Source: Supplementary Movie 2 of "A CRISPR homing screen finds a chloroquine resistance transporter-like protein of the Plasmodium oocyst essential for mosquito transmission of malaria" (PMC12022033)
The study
The authors develop a genetic screen for gene functions in the mosquito stages of the rodent malaria parasite Plasmodium berghei. They follow up one gene, crtl (PBANKA_0916000), which encodes a putative membrane transporter, by comparing a cloned knockout line with wild type in oocysts, the cysts that grow on the midgut of Anopheles stephensi mosquitoes.

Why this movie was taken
It is one of four short time lapses of live oocysts, wild type and crtl knockout, at days 6 and 8 after infection. This one is a crtl knockout oocyst at day 6, on a dissected midgut. The image is a single greyscale panel that looks like transmitted light; no fluorescent marker is shown. Malaria pigment (hemozoin crystals carried over from the blood stage) is highly refractile and needs no stain. Methods give about 30 s of imaging per time lapse; the file has 30 frames, so probably about 1 s apart (interval not stated). No scale bar or clock.

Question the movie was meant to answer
What does the inside of a knockout oocyst look like, where are the pigment granules, and do they change position over this time?

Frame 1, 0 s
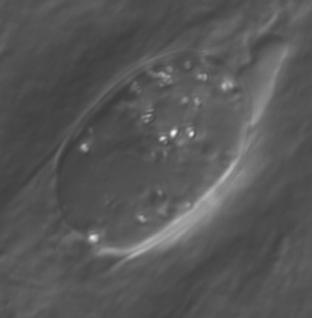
The oocyst is a single Plasmodium cell growing in a capsule between the mosquito midgut epithelium and its basal lamina. Normally it takes up host nutrients, replicates its nuclei without dividing its cytoplasm, and later buds off thousands of sporozoites. It makes no new hemozoin here; the crystals come from haemoglobin digested in the blood stage and reached the midgut inside the ookinete. In the blood stage and ookinete, pigment is held in membrane-bound vacuoles, so crystal position and mobility can report on the compartment around them. CRTL is a putative membrane transporter, and its loss might alter such a compartment, but this oocyst alone cannot show that without the wild type.

At this moment the knockout oocyst is a smooth-walled oval with no sporozoites or budding lobes visible, consistent with growth before sporogony. Its refractile granules, probably hemozoin, lie singly and in small groups, denser toward one end and mid-cell. The other half holds a few near its walls, while its interior is smooth and clear of granules. One very bright granule sits at the margin and may be outside the parasite. A few granules look striped, perhaps because they moved during image capture, so whether they jiggle in place, travel or stay fixed is what later frames must test.

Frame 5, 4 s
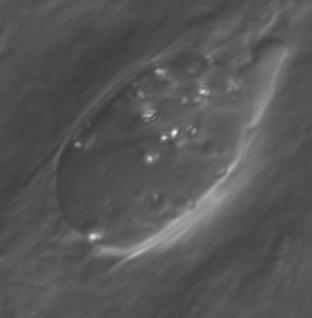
The pigment is mobile inside the living oocyst, but not equally everywhere. Because the capsule and surrounding midgut stay still, the granules are moving within the parasite rather than with the tissue. In the crowded end, most rearrange from one second to the next with no shared direction, so they cannot be followed reliably; one pair on its mid-cell side is an exception, its members flickering but holding nearly the same places. At mid-cell, a bright granule hardly moves while close neighbours shift or change brightness. The striped granule keeps its place but its pattern changes every second, supporting fast, confined jiggling during each exposure. Another, just beyond the mid-cell group, brightens, nearly fades, then brightens again at almost the same spot, probably by tumbling or leaving focus.

Undirected motion fits thermal jostling of crystals in fluid, perhaps within vacuoles whose membranes limit their travel; still ones may be stuck or in denser cytoplasm. Motor-driven transport is less likely without sustained runs, though one-second sampling could miss short ones. The interior of the other half remains clear, so this motion has not mixed pigment through the cell.

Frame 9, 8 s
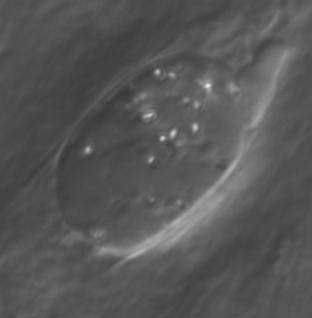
The pigment keeps jiggling without spreading through the oocyst, which strengthens the case for confined motion. At mid-cell, most granules hold their arrangement for four seconds, but one crystal beside the brightest granule edges away by about its own width, then comes partly back. The striped granule becomes a compact, tilted body and then stripes again in almost the same place. Hemozoin crystals are elongated and optically anisotropic, so tumbling on the spot could produce this; small vacuoles or a surrounding cytoplasmic mesh would both allow it.

Most granules are looser in the crowded end, where they appear, vanish and regroup within a second. Along one flank, a granule stays put for about three seconds beside a faint, unmoving arc, then seems to shift inward by rather more than its own width onto the arc's position, unless a neighbour came into focus instead. The arc could be the edge of a vacuole the granule moves in. Neither pattern is a sustained, directed run. The granule at the margin, which I thought might lie outside, also shifts and fades, so it is more likely parasite pigment. The interior of the sparser half stays clear, so whatever excludes or retains pigment still holds.

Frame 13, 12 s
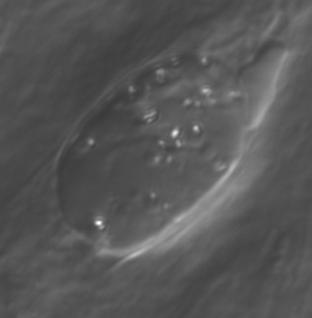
The pigment remains mobile, but different crystals meet different degrees of confinement. The striped granule has now tumbled in place for 12 s, and the roaming mid-cell crystal opens into a bright doublet for two seconds, then becomes a single spot again, more like rotation or a focus change than crystals separating. A crystal free in watery fluid should wander away over this time, so a small vacuole, a tether or a cytoplasmic mesh probably holds the striped one.

The cell's edge is looser. The pole granule brightens and moves inward by about two of its widths over four seconds, now clearly within the oocyst, which supports counting it as parasite pigment. The flank granule again waits about three seconds, then shifts along the wall by more than its own width, and the faint arc it had covered begins to show again where it was before. Another granule comes into view beside the opposite wall. Such pauses and short steps fit diffusion within larger or looser cages, though brief active pulls remain possible.

The interior of the sparser half stays clear, perhaps occupied by a structure that excludes pigment.

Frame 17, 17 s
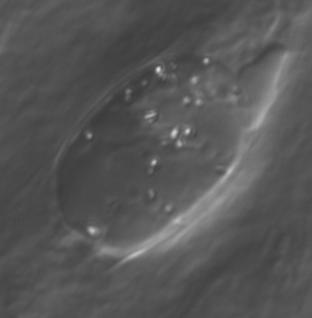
The clearest sign yet that a compartment confines the pigment comes at mid-cell, where one crystal roams behind a boundary. It moves toward its nearly fixed bright neighbour and appears doubled, goes back, then approaches again, crossing nearly two of its own widths, while a faint curved outline beside it stays put. An optical halo should follow the crystal, so this edge is probably the membrane of a fluid-filled vacuole, although unstained contrast cannot prove it. The flank granule tells a similar story: it steps further along the wall at 13 s, pauses about three seconds, then slips slightly back, while the arc it left behind stays in place.

The pole granule steps out to the wall, partly returns, then turns outward again. These reversals favour thermal wandering over motor pulling. The small granules below the mid-cell group reshuffle every second yet remain near one another, so they probably share a larger or looser space. In the crowded end, the steady pair nearly holds its place while nearby granules regroup, so confinement varies even locally. The granule-free interior remains clear.

Outside the crowded end, a fold of tissue begins to slide along the oocyst, while the fixed granules keep their places, so the tissue is not carrying the pigment.

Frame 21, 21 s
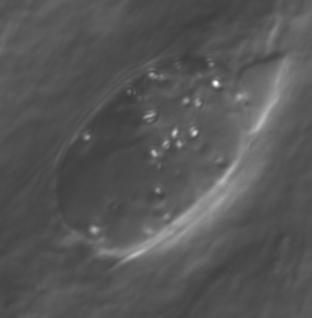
Confinement still governs the pigment, but one crystal covered more ground. The granule below the mid-cell group stays put for a second, steps toward the group by about its own width, slips partly back, then advances again to lie near the lowest members. This stop-and-reverse path suits diffusion through soft obstacles better than a motor run, though two advances one way could include a weak pull.

Its neighbours differ: the striped crystal still flickers in place after 21 s and the crowded-end pair barely separates, while beside that pair a granule brightens sharply, probably entering focus. The pole granule lingers near the wall, jumps inward, then partly returns, another reversal.

The curved outline at mid-cell dims at 21 s but does not shift, and it was clear while its roaming crystal was a sharp single spot at 19 and 20 s. That fits a boundary slipping slightly out of focus better than a ring made by the crystal, though its nature stays unproven. The tissue fold outside the crowded end slides on by about a granule width, yet the fixed granules hold their places. The granule-free interior stays clear, so these local movements are still not mixing pigment through the oocyst.

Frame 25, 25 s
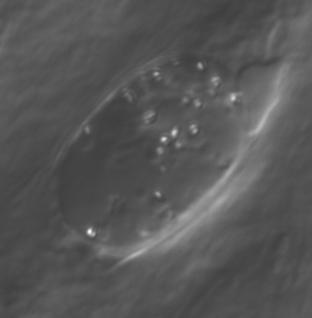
The crystals keep testing their limits without breaking out. The crowded-end pair blurs at 23 s but is back in nearly the same spacing and place by 25 s, while granules around it vanish, reappear and regroup every second. A returning pair points to a cage or tether, whereas its neighbours probably have more room or move in depth. The striped crystal still tumbles on the spot.

The edge shows slower shifts. The flank granule creeps along the wall toward the crowded end by rather more than its own width, dimming as it goes; the pole granule jumps outward, then drifts back over three seconds. The lowest mid-cell granule moves closer to its group. These directions differ, so no common cytoplasmic flow carries the pigment; local diffusion explains them best, though a weak pull on one granule remains possible.

The mid-cell outline is clear again and stays beside the roaming crystal whether that crystal is sharp or split, so a real boundary remains plausible. The arc beside the flank granule also holds its place as that granule moves away.

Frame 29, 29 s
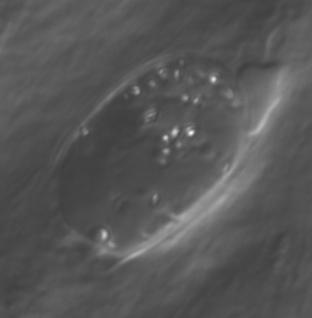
The pigment ends these four seconds as it began the movie: mobile, but held near home. The striped crystal still tumbles on the spot after 29 s, and the crowded-end pair keeps its spacing while granules along the nearby wall appear within a second, probably by moving in depth.

The looser granules reverse again. The pole granule lingers by the wall, then jumps inward by rather more than its own width. An isolated granule between the mid-cell group and the pole edges toward the wall for three seconds, then seems to snap back. The two lowest mid-cell granules close, part and close again. Such reversals favour diffusion in cages of differing size.

The roaming mid-cell crystal splits, merges and splits again. Its curved outline looks less complete at 29 s, but the part still visible has not moved, which suits a fixed boundary, probably a vacuole membrane, partly out of focus.

The granule-free interior never fills, so some structure or dense cytoplasm probably excludes pigment. Whether losing CRTL causes this mobility needs the wild-type oocyst for comparison.

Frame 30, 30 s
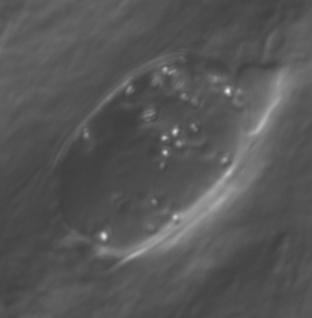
The pigment is still jostling inside the same cages, and this last second shows how easily focus changes can pass for travel. Near the wall of the crowded end, one bright granule fades while another brightens about three widths away. Faint bodies lie at both sites before and after, so two crystals probably tumbled or changed depth, rather than one making a fast run. The spots that sharpen along the opposite wall could have the same cause.

The roaming mid-cell crystal shifts by about its own width and dims to a weak doublet, while the four brightest granules beside it barely move. The curved outline below it is more complete again and in the same place, although the crystal beside it is now faint; a ring produced by the crystal should have dimmed and moved with it, so a vacuole membrane remains the best reading. The two lowest mid-cell granules part slightly again, and the striped crystal still holds its place. The clear interior stays empty, so 30 s of motion has not mixed the pigment.

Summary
At day 6 the knockout oocyst is a smooth-walled cell with no visible sporozoites or budding. It holds refractile granules, probably hemozoin made in the blood stage and carried in by the ookinete. From 0 to 30 s the crystals jostle without a shared direction, as thermal motion within limits would produce. The striped crystal flickers within about its own width throughout, and the brightest mid-cell crystal barely moves. Others have more room. The pole granule reverses repeatedly by one to two widths, and sits further along the wall and slightly inward at 30 s. The flank granule moves inward at 8 s and along the wall at 12 to 13 s, then wanders there. A granule below the mid-cell group lies close to it by 25 s. The crowded-end pair keeps its spacing, though it dims and shifts slightly by 30 s. Beside the roaming mid-cell crystal and the flank granule, faint arcs stay in place while the granules move about them, as the edges of vacuoles would. Tethers or a cytoplasmic mesh could still hold the tighter crystals. One clear region never fills. From about 12 s, tissue outside the crowded end slides, without carrying the pigment.

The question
For this oocyst, the movie answers clearly that pigment changes position. Granules lie singly and in groups, mainly in the crowded end and at mid-cell, with others along the walls and at the opposite pole; the interior of the sparser half remains clear. Pole, flank and lower mid-cell granules wander alongside nearly fixed ones. The movie answers only partly what the inside looks like: wandering within separate patches and fixed arcs favour fluid-filled vacuoles, and the authors describe granules moving in enlarged vacuoles, but nothing here labels a membrane, and focus changes can mimic travel. Mobility itself is not unique to the mutant. In the study's wild-type oocyst of the same age, some granules near the wall also move, but long rows stay fixed: about a third of its detected granule positions persist through most frames, against about a tenth here. With one oocyst of each and no scale bars, this suggests but does not establish that losing CRTL frees the pigment.

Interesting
First, the striped crystal changes pattern at nearly every sample while staying in place. It may spin in a small vacuole, although motion during image capture could create the stripes. I am fairly sure it is confined, unsure by what. High-speed polarised imaging with a vacuole-membrane marker could test this.

Second, pigment borders the clear region but never crosses its interior. A large vacuole, nuclear material or dense cytoplasm could exclude crystals. I am confident of the absence in this focal plane, not of the cause. DNA and membrane dyes, optical sections and electron microscopy could tell these apart.

Third, a tissue fold outside the crowded end slides by about three granule widths between 12 and 30 s, while the oocyst wall keeps its shape. On one flank the brightness passes from an outer to an inner line of the wall, but neither line moves, so this is probably a change in the light path. Midgut muscle may be contracting or relaxing, and the capsule may resist the load; drift or drying is equally possible. My confidence in the cause is low. Longer imaging with labelled muscle, with and without a contraction blocker, would test it.

